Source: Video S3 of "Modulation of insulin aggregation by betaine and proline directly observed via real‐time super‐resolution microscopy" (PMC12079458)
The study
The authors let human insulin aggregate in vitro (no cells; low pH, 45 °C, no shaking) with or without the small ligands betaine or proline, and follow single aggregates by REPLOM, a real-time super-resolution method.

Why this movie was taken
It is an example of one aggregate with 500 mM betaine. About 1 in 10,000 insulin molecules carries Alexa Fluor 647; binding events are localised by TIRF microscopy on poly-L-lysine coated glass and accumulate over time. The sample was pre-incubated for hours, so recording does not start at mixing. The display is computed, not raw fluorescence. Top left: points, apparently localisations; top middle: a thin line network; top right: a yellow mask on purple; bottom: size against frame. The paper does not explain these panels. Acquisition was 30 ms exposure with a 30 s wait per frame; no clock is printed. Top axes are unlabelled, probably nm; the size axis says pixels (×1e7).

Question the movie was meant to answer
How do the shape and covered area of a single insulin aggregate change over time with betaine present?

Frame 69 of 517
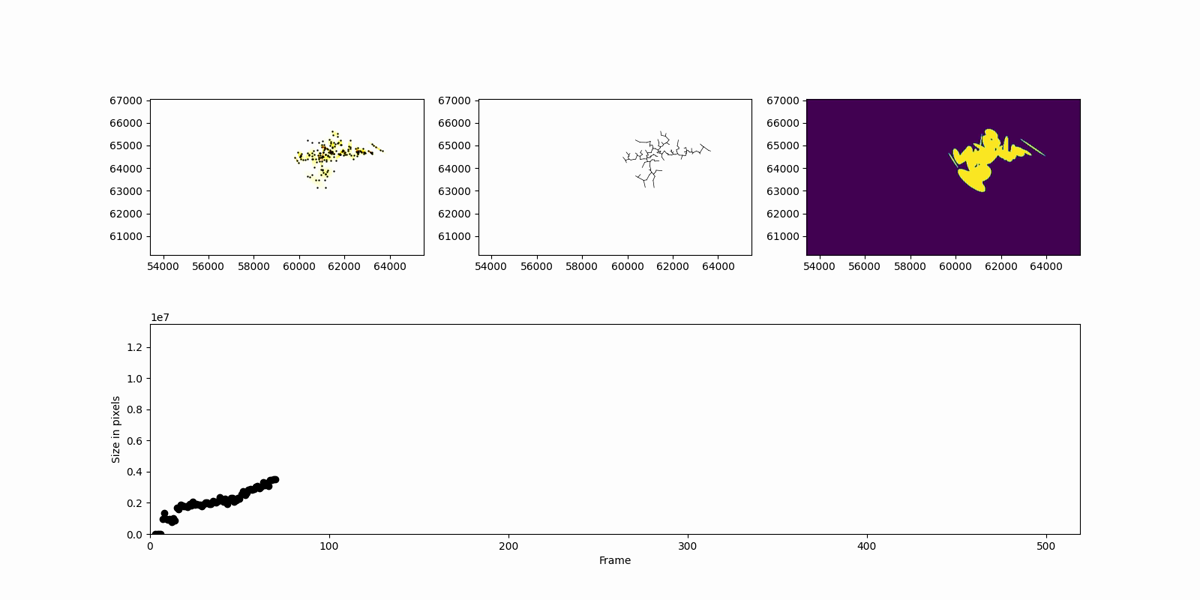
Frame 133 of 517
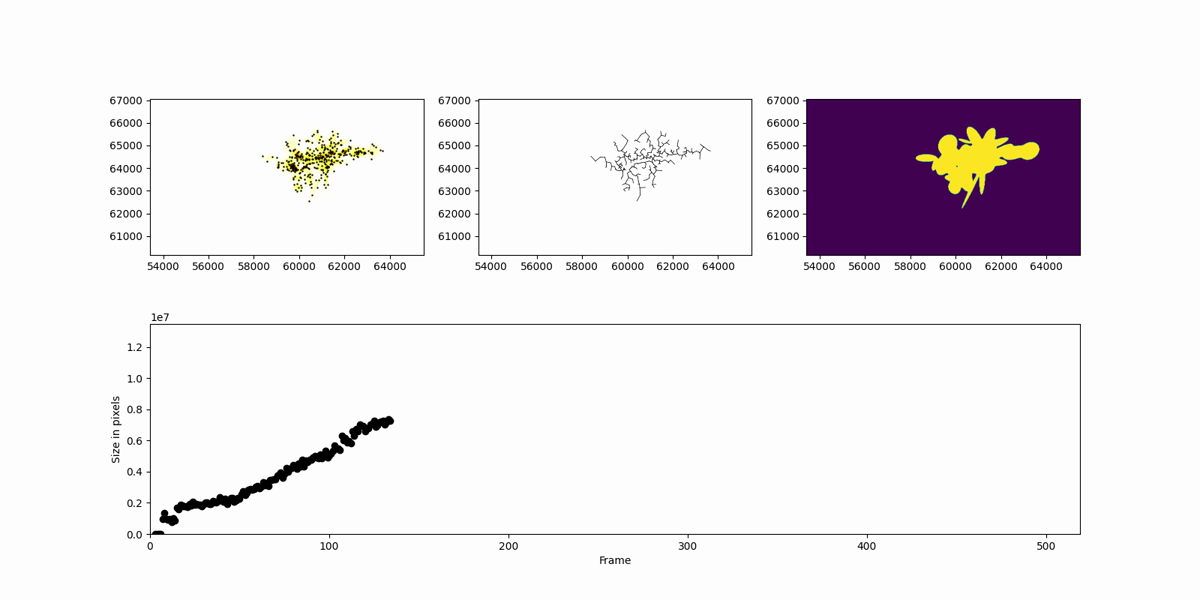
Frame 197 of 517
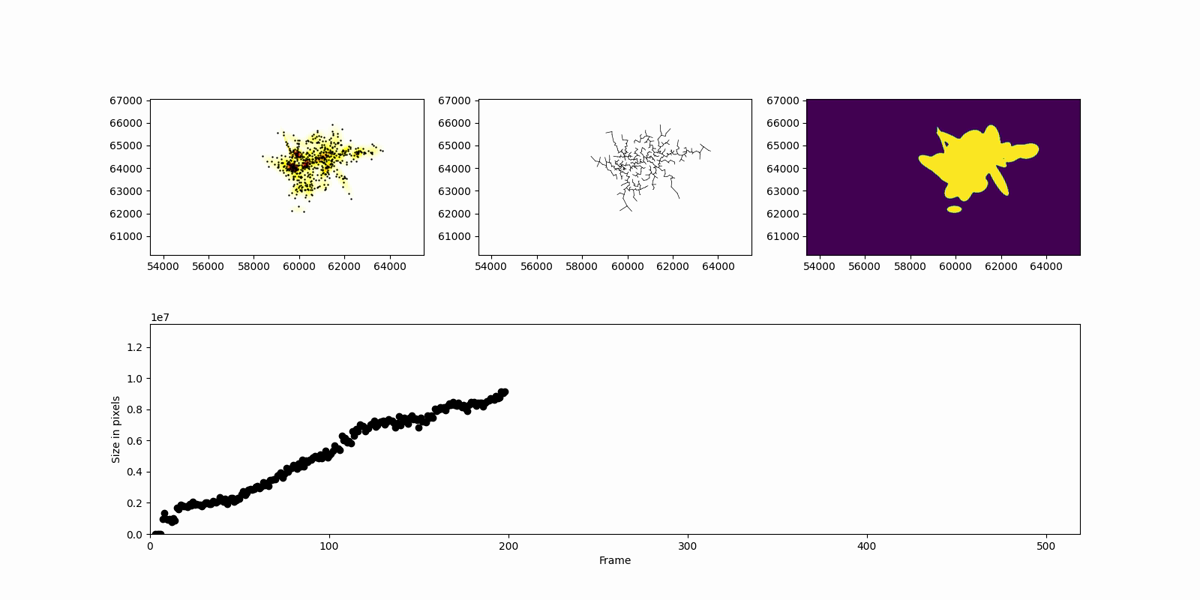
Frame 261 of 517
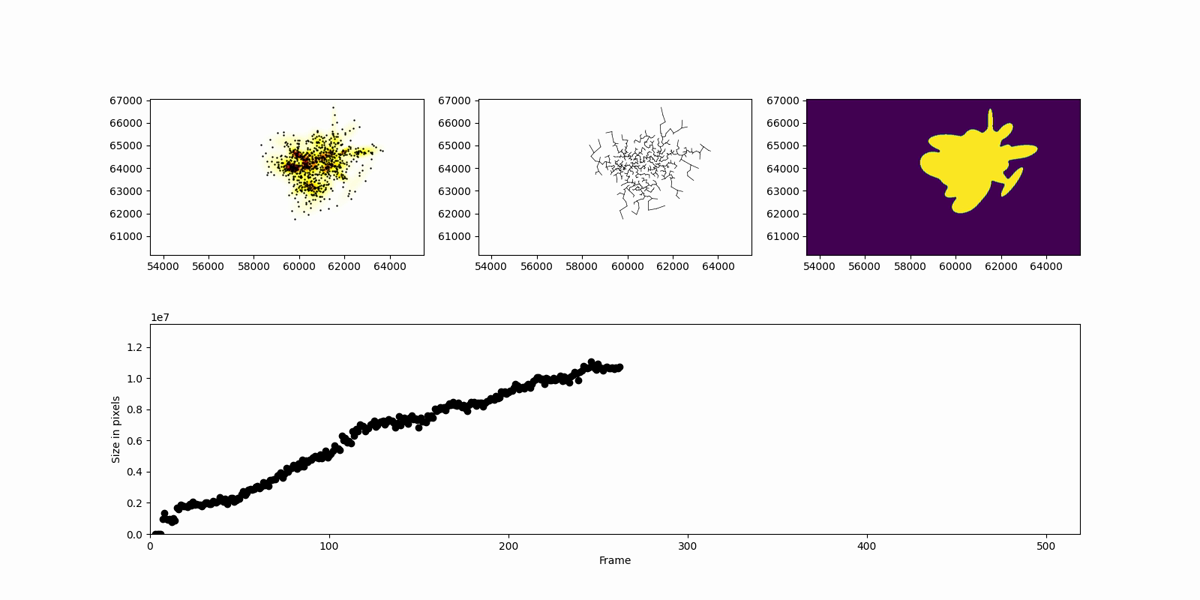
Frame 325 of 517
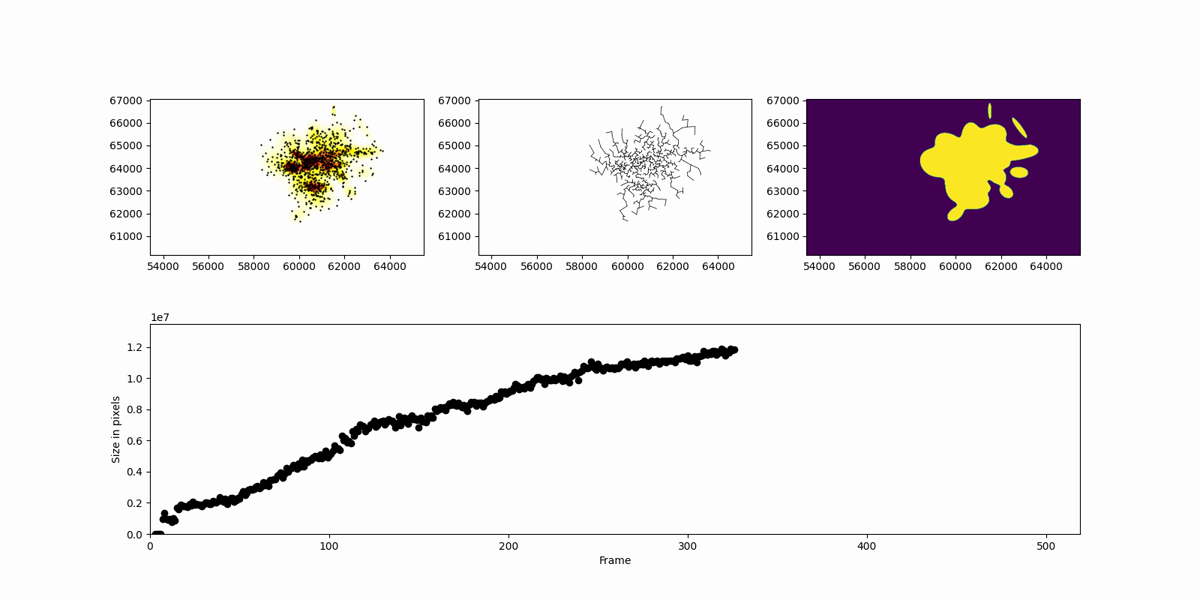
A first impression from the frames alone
The decelerating part of the growth curve may partly be a sampling curve of amyloid that already exists. Recording starts hours after mixing, only about 1 in 10,000 molecules is labelled, and detections accumulate. If labels bind over an existing footprint with a dense centre and sparse rim, detected area rises and then slows as new points increasingly fall inside, even with no physical spreading. The late curve has that form: area slows about sixfold while separable detections fall only about 30%, and the share outside the old outline drops from about half (frames 69–133) to under one tenth (261–325). The slow start before about frame 48 and the ordered advance of one end to about frame 101 argue against sampling as the whole explanation. This null model matters because a plateau in such curves could be mistaken for depletion or ligand inhibition.

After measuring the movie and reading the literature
Slowing aggregate curve is not just sampling
In one filmed insulin clump, the order in which detections arrive shows that the slowing growth curve is not simply random sampling of a clump that was already finished, although sampling may still add to the slowest, late part.

A clump of insulin is followed by recording where rare labelled molecules land. The first reader asked whether its slowing curve might only be the filling-in of a clump that already existed. The direct test, imaging the whole amyloid, cannot be done on this movie. The order of detections can be tested instead, in one aggregate with 1,104 separable detections.

The slowing is real as drawn: about 30 px/frame around frames 65-129 and 4-6 after 321, while separable detections fall only from 2.5-2.8 to 1.7-1.8 per frame. The claim that under a tenth of detections later fall outside the old outline is not confirmed: 67%, then about 25%, then 36%; a hull gives 7-13%.

If labels sampled a finished footprint, order would not matter. It does. Because overlaps in the core are lost, shuffling alone is biased, so I compared the movie with simulated fixed footprints that lose overlaps in the same way. At 5 of 5 start points (frames 133 to 389) the movie opens new ground later than those controls. A fixed footprint would also reach 58% of its final area by frame 69; the movie reaches 37%. In 14 of 56 coarse regions, detections start later than their own counts allow. This meets the reader's refutation criterion.

The late part is less clear. After frame 261, sparse detections show no outward front, although S1 and S2 do and thinned S2 still does. My copy of the lab's area rule no longer separates the movie from simulated sampling there (z -2.2; controls -2.4 to +1.7). Some windows show no order effect. Sampling could therefore contribute substantially after frame 261 (about one in four), and background or docked pieces are not excluded.

The same points slow only twofold by simple disc area but sixfold as drawn. The earlier REPLOM paper counts area above an average probability density, and my version tracks the mask. Unseen core hits could then flatten the curve. That remains a conjecture: the fitted final area is too small, and in 24 late windows the mask grew with visible core hits (rho +0.40), against the prediction.

The paper reads a plateau in another small aggregate as termination by betaine (Fig 3f). In Video S3, 498 of 1,104 separable detections come after 127 min. This concerns one aggregate, probably not the plotted one, so it is a caution and no refutation. What is left as new is small: an order test that rejects a fixed footprint, with the cause of the slowing untested.

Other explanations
(a) Sampling of a footprint fixed from the start: about 0.03. Predicts 58% of final area by frame 69; observed 37%. Fails the order test at 5 of 5 start points.
(b) Sampling contributes substantially after about frame 261: about 0.25. FOR: no front (rho 0.07), while the same test finds one in S1 and S2 late windows (0.30, 0.39) and in thinned S2 (0.52); lab-style area does not separate it from sampling; late stationary curve shape is similar, 0.81 -> 1.00 against 0.74 -> 1.00. AGAINST: disc-union order tests after 261, 325, 389.
(c) Area rule exaggerates the slowing: about 0.3, may coexist. FOR: same points slow 2-fold by disc, 6.3-fold as drawn; hidden core hits raise the modelled slowing to 3.2-5.7-fold. AGAINST: mask growth in 24 late windows rises, not falls, with visible core detections (rho +0.40, p 0.05); best hidden rates give too small a final area (5052-5544 against 6597 px); share left out by the mask was equally high at frame 69.
(d) Complete termination by betaine or depletion by frame 517: about 0.1. Detections persist at 1.7-1.8/frame. Partial depletion is not excluded.
(e) Background or docking of small pieces in the late rim: about 0.15, may coexist; not testable here.
(f) Drift or spliced frames: unlikely; 3 near-identical pairs of 516, drift correction in Methods.

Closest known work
Nearest: PMC9392779 (opened), the original REPLOM paper. Same method and protein; defines area as the region above average probability density of a Gaussian mixture, notes jumps and fluctuations from the fit, models the plateau as saturation without monomer flow. In the parts read there is no sampling null. LEFT AS NEW: only an order test of this null on one published movie, and the unproven caution about the area rule.
PMC10897458 (passages opened): SEMORE, validated on simulated growth plus noise; tests segmentation, not plateaus.
PMC5241698 (passages opened): density and dimension limit localisation imaging speed; no growth curve.
PMC10100569 (passages opened): stop-and-go prion fibril growth by TIRF; length seen directly.
PMC6192211 (listed only): labelling density and reconstruction quality.
Searches for order or accumulation nulls found no match.

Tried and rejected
Plain permutation is biased because lost core overlaps alone push z below zero (down to -2.3 +/- 2.0 in S3 controls), so it is kept only beside stationary controls. The disc order test in S1 and S2 gives -81 and -147, but stationary controls there are also -11.5 and -34.7 because overlap loss is severe; direction only, one start point each. First censored null over-spread, 12,178 against 10,324 px; the whole-movie one too, 8,672 against 6,536 px by the lab rule, so only fractions are used. Outward ordering in sparse S3 detections is weak even overall (rho 0.24 from start; partial 0.02 for 133-261), and S2 0-300 gave rho -0.08. Hierarchical ellipses slow 1.4-2.3-fold. Fixed count thresholds 2.0-2.1-fold against 2.55-fold for the relative rule on visible points: the rule alone does not make 6-fold.

